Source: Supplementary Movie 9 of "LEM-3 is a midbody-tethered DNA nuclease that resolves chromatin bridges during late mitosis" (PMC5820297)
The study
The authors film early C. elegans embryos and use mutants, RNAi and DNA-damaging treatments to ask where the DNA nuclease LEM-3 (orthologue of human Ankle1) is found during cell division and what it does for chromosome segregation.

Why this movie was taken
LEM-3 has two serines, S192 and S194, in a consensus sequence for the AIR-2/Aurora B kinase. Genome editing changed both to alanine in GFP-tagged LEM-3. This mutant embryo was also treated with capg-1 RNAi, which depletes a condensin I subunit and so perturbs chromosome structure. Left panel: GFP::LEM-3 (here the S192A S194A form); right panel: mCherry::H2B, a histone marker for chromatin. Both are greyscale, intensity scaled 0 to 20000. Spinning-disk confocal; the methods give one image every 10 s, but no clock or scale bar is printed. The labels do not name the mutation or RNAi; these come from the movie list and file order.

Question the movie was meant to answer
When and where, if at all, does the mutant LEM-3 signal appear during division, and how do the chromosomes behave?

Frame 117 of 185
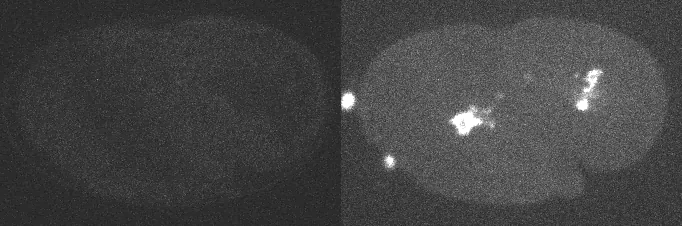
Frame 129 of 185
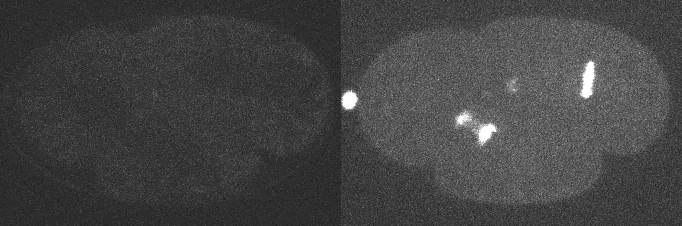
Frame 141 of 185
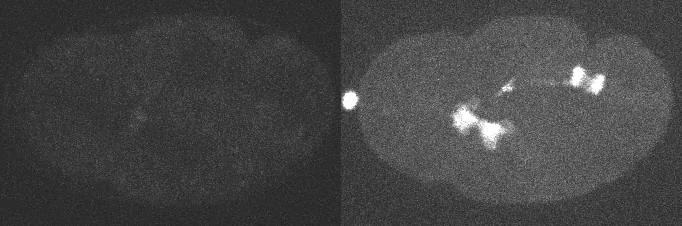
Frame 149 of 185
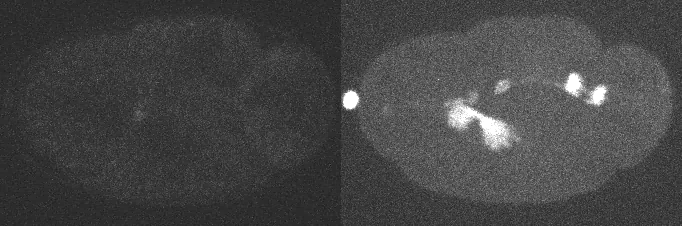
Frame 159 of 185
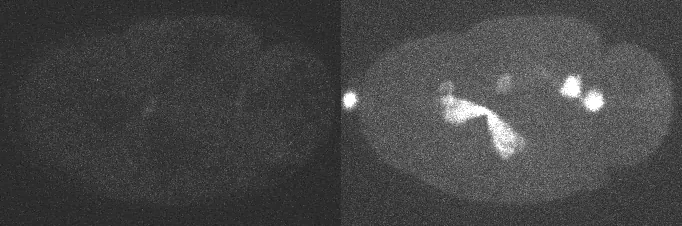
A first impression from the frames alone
The old first-division LEM-3 dot may drift into AB's bridge midpoint, so AB's focus may not be purely new recruitment. Frames: around 127 a mutant LEM-3 dot lies near the first-division remnants, well off AB's midpoint. In 127, 129 and 132 it moves stepwise toward AB's sisters. By 137 a band lies close to the end of that path, and by 159 a streak leads from AB's waist back toward the old remnant. At 174-179 AB's dot sits beside the bridge on the side facing the old remnant. Known: the first midbody remnant persists and is moved by cortical flow in early C. elegans embryos. Inference: part of AB's signal could be an inherited midbody rather than protein newly recruited without S192/S194. The notes count AB as independent recruitment; only the zygote and P1 foci are clearly independent. The band's growth still favours some new recruitment.

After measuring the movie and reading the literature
Old midbody dot nears, but precedes, new one
In one worm embryo, a faint spot of mutant LEM-3, probably left over from the first division, moves toward the place where the anterior daughter is dividing, but the larger LEM-3 band there appears too suddenly, too widely and too brightly to be that spot, so most of the band is fresh signal.

When AB divides in this S192A S194A, capg-1(RNAi) embryo, is its LEM-3 focus fresh protein, or the old first-division midbody arriving from next door? The direct tests, photobleaching or photoconversion with a z-stack and a midbody marker, cannot be run on this file. What follows is one embryo, with one same-mutant control.

The movement is real. A GFP spot goes from (168,87) at frame 122 to (148,96) at 132, about 3 um in 100 s, and is present in 7 of 7 unaveraged frames from 126 to 132. The larger H2B remnant does not move with it. That it is the first-division midbody is inferred: the original focus is followed from 36 to 72, then mostly lost until 107.

The dot does not turn into AB's band. At 132 it is at (147,97); one frame later two spots appear between AB's sisters, 18 and 30 px away, where earlier steps were about 1-5 px. A separate spot then lies beside the band in 4 of 4 unaveraged frames, 136-139, and a three-spot fit is preferred in 12 of 12 windows. The midzone gains about 2,600 units against the dot's 400-900.

Some measurements go the other way. At 133-135 the dot is not found as a peak and its aperture signal is near noise; only the fit retains it. A faint spot moves toward the band at 139-145, and the band later shifts toward the remnant. Signal between the sisters before 133 may be haze. A minority contribution is therefore not excluded.

Movie 8, the same mutant without capg-1 RNAi, is the best control. Its AB midbody reaches about 2,900 units, with at most 386 at the old interface and no tracked arrival. P1 forms a focus in both mutant embryos. Against it, a few faint spots occur near the interface before AB anaphase and the AB focus is lost at 124-130, so an unseen remnant is possible.

At 158-180 a side dot and a bridge focus coexist 10-20 px apart; the bridge focus fades while the side dot brightens. Whether the side dot is the old remnant or AB's displaced midbody is open.

The paper arrows AB's mutant focus in Fig. 5e and acknowledges residual midbody location, without discussing its source. The nearest opened paper, PMC6983721, already shows AB's midzone swept toward EMS, which inherits both midbodies, so their closeness is expected. Left as new is a modest detail in one embryo. AB's focus is best counted as mostly new recruitment, with a small inherited share not excluded; the carrying mechanism is untested.

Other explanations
1. The inherited dot makes up most of AB's band: about 4%. For: the path points at the midzone and the dot fades as the band appears. Against: distance in one frame, signal budget, Movie 8.
2. The dot joins and gives a minority of the signal: about 16%. For: drop-out at 133-135; spot moving toward the band at 139-145; spots hard to separate at 145-156. Against: separate spots at 136-139 and 158-180.
3. The dot is LEM-3 on leftover bridge DNA, not a midbody: about 20%, a question of identity that is separate from 1 and 2. For: thin H2B threads lie near it and a GFP streak follows one at 139-145. Against: the larger H2B remnant does not move with it.
4. The late side dot is AB's own midbody displaced toward P1/EMS: about 50%, open. For: AB's midzone is normally swept toward EMS (PMC6983721), and the bridge focus fades as the side dot brightens. Against: a third spot was beside the band by 135-139, though not tracked through.
5. Noise, hot pixel or bleed-through: <2%. Fixed hot pixels, e.g. (95,79) here and (137,51) in Movie 8, do not move.
6. A focal-plane change makes the band appear suddenly: about 5% as the whole explanation. Cytoplasmic background is steady at 53-55, but that is not a focus test.

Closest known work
Nearest, PMC6983721 (opened, passages): AB's furrow is strongly asymmetric, AIR-2 on AB's midzone is swept toward EMS, and EMS inherits the P0 and AB midbodies. Same: old and new midbodies end on the same side. Differs: no LEM-3, no chromatin bridges.
PMC5087666 (opened, passages): the P0 midbody is released and internalised about 7 min after the four-cell stage. Same: it persists through AB division. Differs: other markers.
PMC5820297 (source, opened): plots AB's mutant focus, not the dot's movement.
PMC11975286 (opened, passages): LEM-3 domains needed for midbody recruitment; nothing found on inherited foci.
PMC10131833 (abstract only): human ANKLE1 at the midbody.
Singh and Pohl 2014 and Ou et al. 2014 are cited in PMC5087666; not opened.
Left as new: only that a mutant LEM-3 dot, probably on the old remnant, is still visible at AB anaphase in one capg-1(RNAi) embryo and lies next to AB's new focus.

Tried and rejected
Merger by frame 137: not supported. Bleed-through, repeated frames and fixed hot pixels rejected as causes. Linking the first-division focus across 74-106, and the dot across 133-135 by peaks and across 139-157, was tried and failed. Movie 10 gave only a fixed hot pixel and edge peaks. A midpoint-based trace in Movie 8 lost the sisters after frame 122 and was replaced by fixed-site apertures. Four literature searches found no paper on LEM-3 carried from an old midbody to a new one (31-34 read as leads only).

